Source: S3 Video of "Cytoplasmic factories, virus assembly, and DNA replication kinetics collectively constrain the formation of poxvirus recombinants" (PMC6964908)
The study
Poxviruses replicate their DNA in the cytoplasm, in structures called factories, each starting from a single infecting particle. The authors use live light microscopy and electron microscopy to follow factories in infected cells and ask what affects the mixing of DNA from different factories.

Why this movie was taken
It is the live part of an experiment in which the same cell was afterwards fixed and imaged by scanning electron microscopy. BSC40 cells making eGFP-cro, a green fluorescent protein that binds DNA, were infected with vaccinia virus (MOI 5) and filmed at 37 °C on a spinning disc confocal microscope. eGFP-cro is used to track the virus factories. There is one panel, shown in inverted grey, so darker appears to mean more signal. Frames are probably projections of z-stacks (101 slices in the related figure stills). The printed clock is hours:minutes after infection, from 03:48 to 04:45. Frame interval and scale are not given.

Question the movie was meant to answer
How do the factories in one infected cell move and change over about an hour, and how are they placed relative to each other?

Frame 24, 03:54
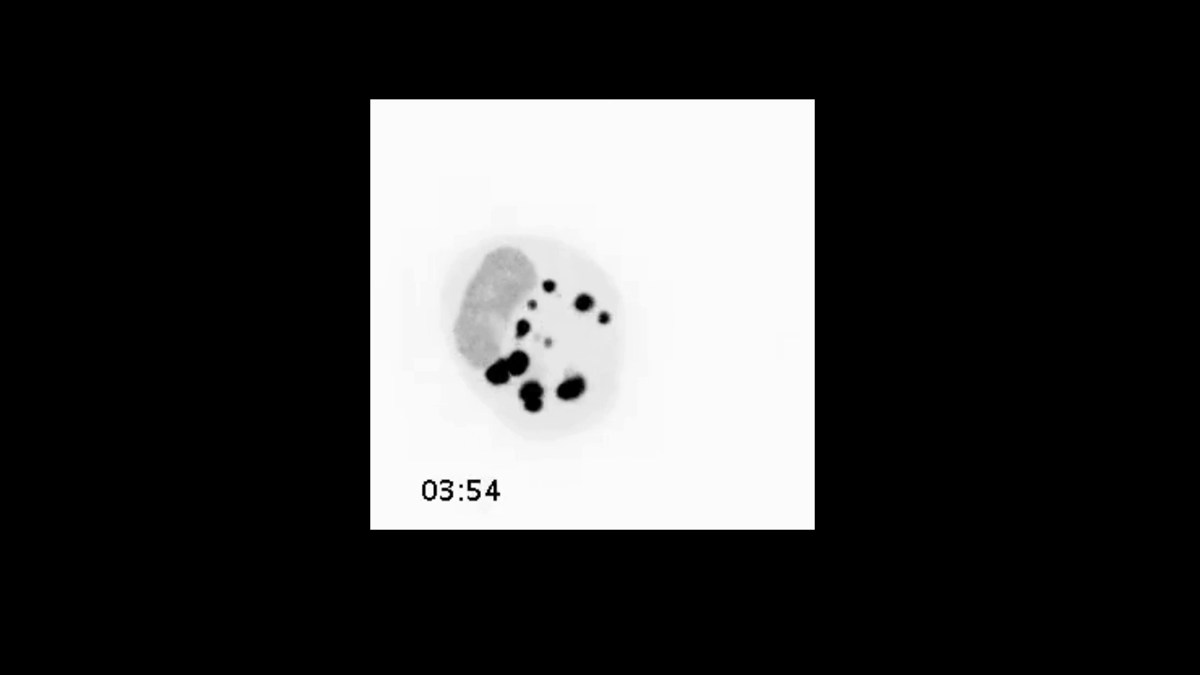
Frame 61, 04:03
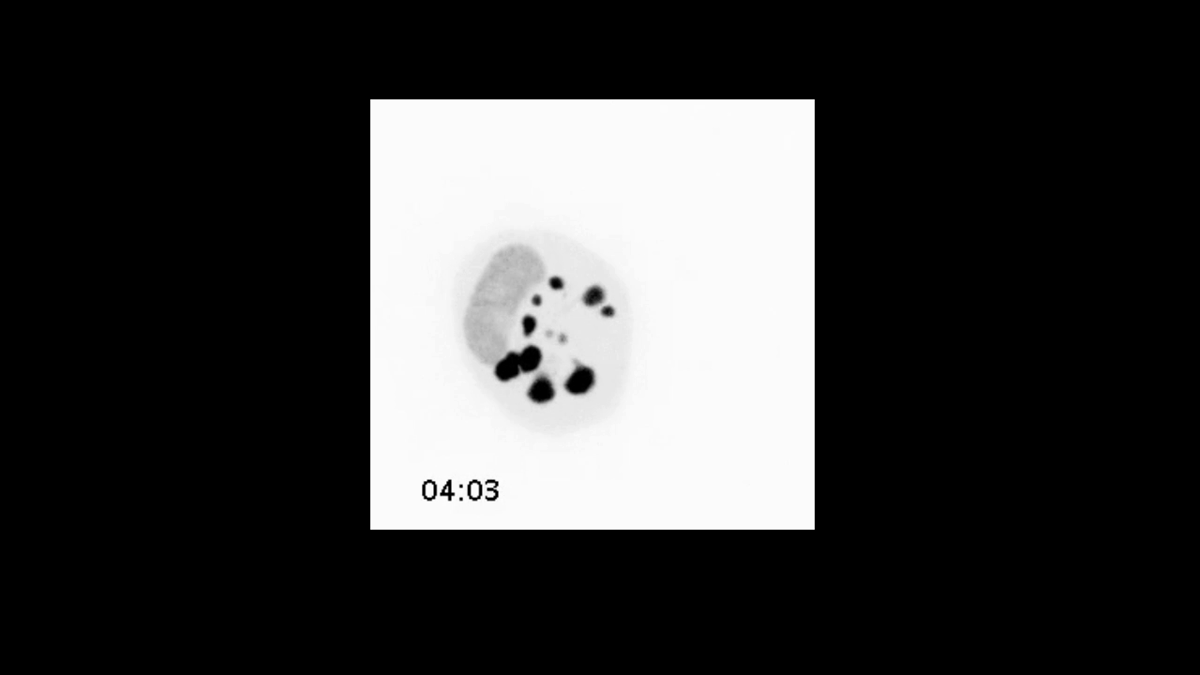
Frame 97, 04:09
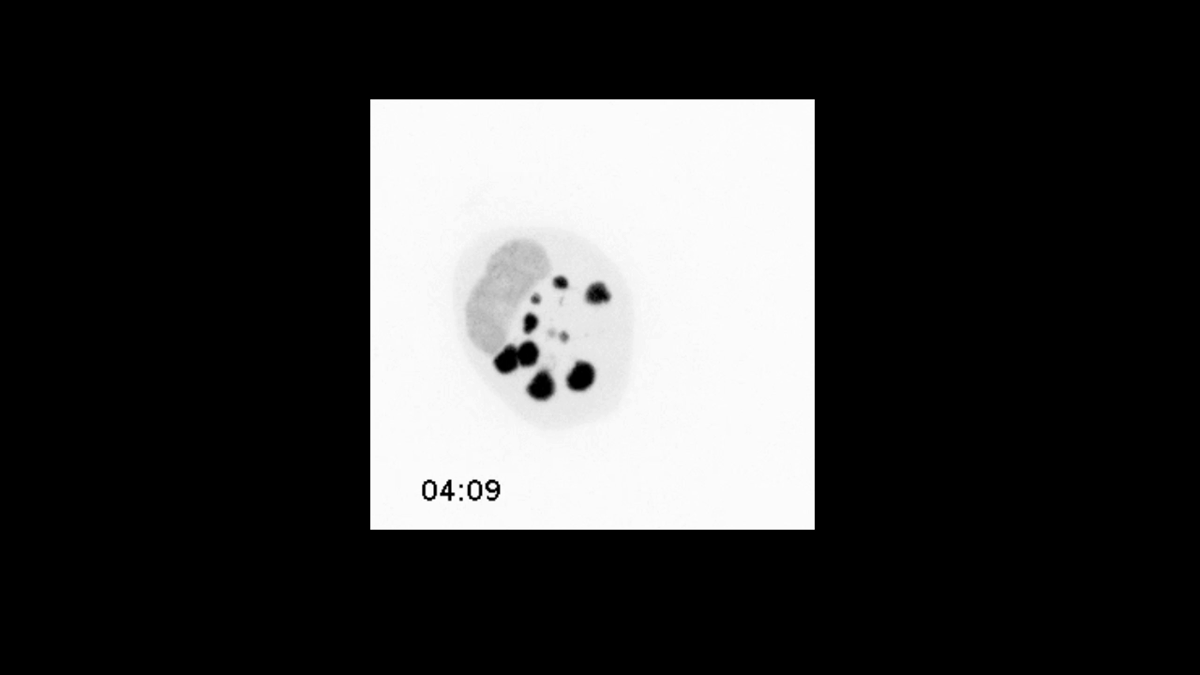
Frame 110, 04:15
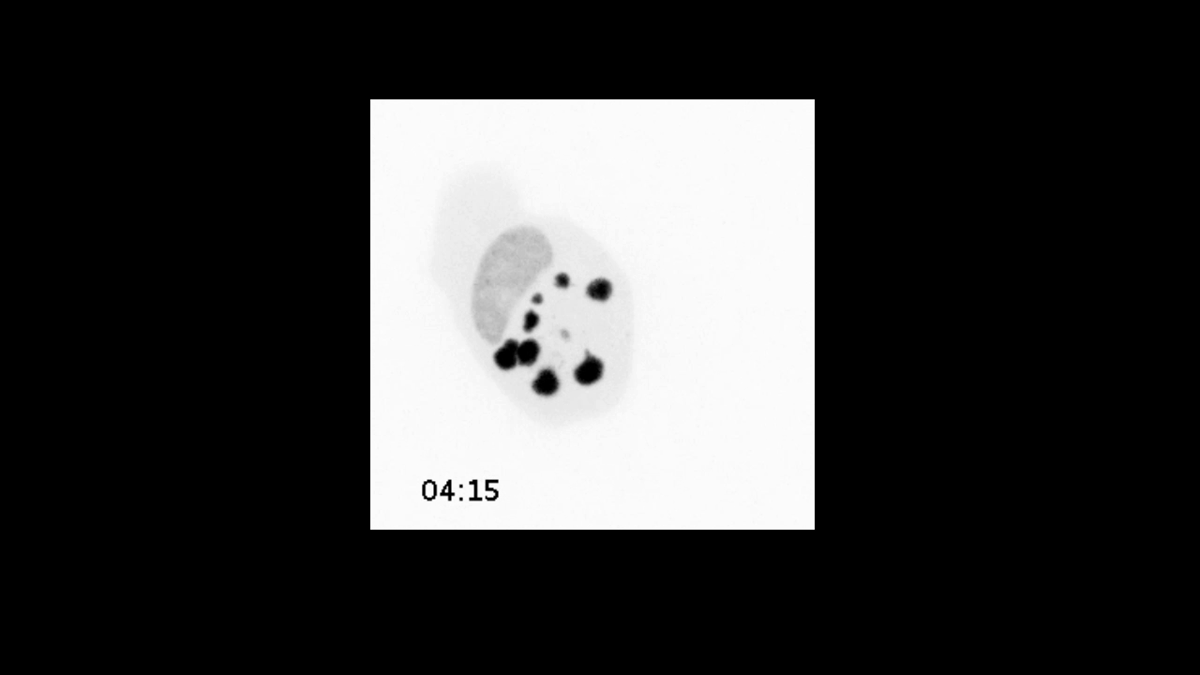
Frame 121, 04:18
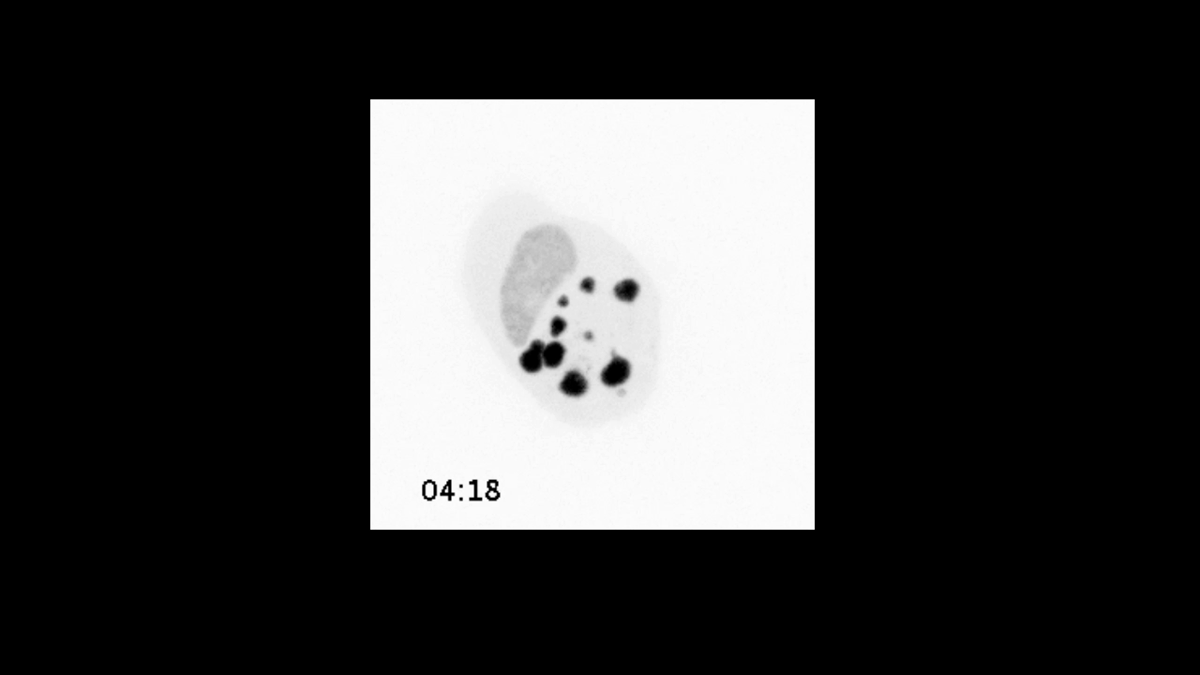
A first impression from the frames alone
The factory array slowly shortens along one axis and widens along the other while neighbours keep their order. The notes call the arrangement nearly constant, but centre-to-centre distances judged by eye on the contact sheets change in a directed way. The small factory by the nucleus's larger lobe and the bilobed factory come closer by roughly 15-20% between 03:48 and 04:45. So do the edge and outer factories, by a similar amount. Over the same time the edge factory and the tapered factory move apart by roughly a third, and the bilobed-to-outer spacing hardly changes. Much of this change is present by 04:24-04:33, and it looks progressive rather than random. Inference: the factories may be carried as passengers in a shared, deforming cytoplasmic network (ER, vimentin or actin cortex), which brings some pairs together and pulls others apart. Cell-scale deformation, more than independent factory transport, could then set which genomes get a chance to meet. Tilting of the cell in depth could also produce part of it.

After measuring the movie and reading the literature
Virus factories seem to stretch; cell probably rolls
In one of three filmed cells, the cluster of vaccinia DNA factories beside the nucleus looks squeezed one way and stretched the other over an hour, but these flat projections fit the cell contents rolling in depth at least as well as true stretching.

The test that would settle this, 3D positions of the factories over time, cannot be run on projected movies. What follows is one cell.

In a vaccinia-infected cell the DNA factories form a ring beside the nucleus. The first reader saw the ring shorten along one axis and widen along the other between 3:48 and 4:45. The pixels agree. Across 20 real images and eight factories, the named pairs approach by 17% and 12%, another pair separates by 31%, and the two bottom factories keep their spacing; noise is about 1.6 px and the order round the ring is kept. Most of the change falls at 18-42 min, overlapping a bleb and a fast shift of the cell.

The movement is coherent: one affine map explains 67% of the non-rigid part (p=0.008). It is coherent in only 1 of 3 cells: S4 and S2 are at chance.

Is the cytoplasm strained, or do its contents roll in depth? Roll predicts hidden late positions better (6.0 px, against 9.3 for planar strain and 10.6 for neither; best for 6 of 8 factories). It also takes in the nucleus: a planar strain shared by nucleus and factories would bring the nucleus nearer the ring along the shortening axis, but it moves away, while a rolling body fits all nine points to about 2 px, against 4.8. The nucleus might, however, simply move by itself.

Three results count against roll alone. A roll model fits simulated planar strain nearly as well as the strain model, and also beats strain in S4, where factories move separately, so fit quality alone proves little. Fig 7B shows six of the factories in one optical slice at the end, yet pure roll needs two of them 6.8 um apart in depth. With depth limited, roll gives 7-12% of the 17% shortening. Some squeezing may be real.

I put roll as the main cause at 55%, true strain at 28%. Seen: a coherent projected change. Untested: roll itself, any network or contractile mechanism, and any effect on genome meetings.

The paper shows stills of this cell in Fig 7A; I found no discussion of array shape. The nearest work, PMC4985154, tracks the same kind of factories moving and fusing. What is left as new is small: a coherent change in one cell, probably mostly projection.

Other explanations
(a) True strain of a shared network as main cause, about 28%. For: coherent displacement in 1 of 3 cells (p=0.008; permutation p=0.018); Fig 7B limits depth and leaves shortening that roll does not explain; nuclear outline changes in the same sense, x about 82->96 px, y 119->98, though roll gives that too. Against: residual after one affine still 6.9 of 11.9 px; held-out prediction 9.3 px, little better than no strain at 10.6; nucleus offset moves the opposite way; cell outline does not shorten (211->227 and 176->187 px, a check, confounded by blebs).
(b) Independent factory movement or transport, about 12%. For: it dominates in S4 and could explain the poor affine prediction of B, E1 and G. Against: order kept, coherent pattern in S3.
(c) Centroid shifts from stack truncation, cell movement during the stack, or merging blobs, about 5%. For: B and F partly missing, B merges. Against: changes many times the 1.6 px noise and not limited to one factory.
(d) Stage drift or in-plane rotation: cannot change pair distances.

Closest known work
Nearest: PMC4985154 (opened, passages). Same system, live eGFP-cro tracking of VACV factories; they move, migrate to the nuclear edge and fuse. No array geometry, roll or strain in the passages read. Left as new: only the measured coherent projected change in one cell, and its ambiguity.
PMC9415595 (opened, passages): collision counts and waiting times against number of factories, treated as stochastic.
PMC5425256 (opened, passages): F11/RhoC-ROCK contraction and blebbing of vaccinia-infected cells from 2 h; a possible setting for a rounded, blebbing cell; no factory tracking in the passages read.
PMC7307154 (opened, passages): birnavirus factory coalescence depends on microtubules and actin; different virus, individual movement.

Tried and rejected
One affine strain as a sufficient description: large residuals, poor held-out prediction. Pure rigid roll as the full answer: conflicts with Fig 7B and under-predicts A-F when depth is limited. In-sample roll fit as proof of roll: failed its control on simulated strain and on S4. Cell-wide planar strain: wrong nucleus offset. First automatic track of C: on the nucleus, replaced. Unbounded nine-point depths: impossible. Free scale: no gain. Cell outline as strain gauge: confounded by blebs.

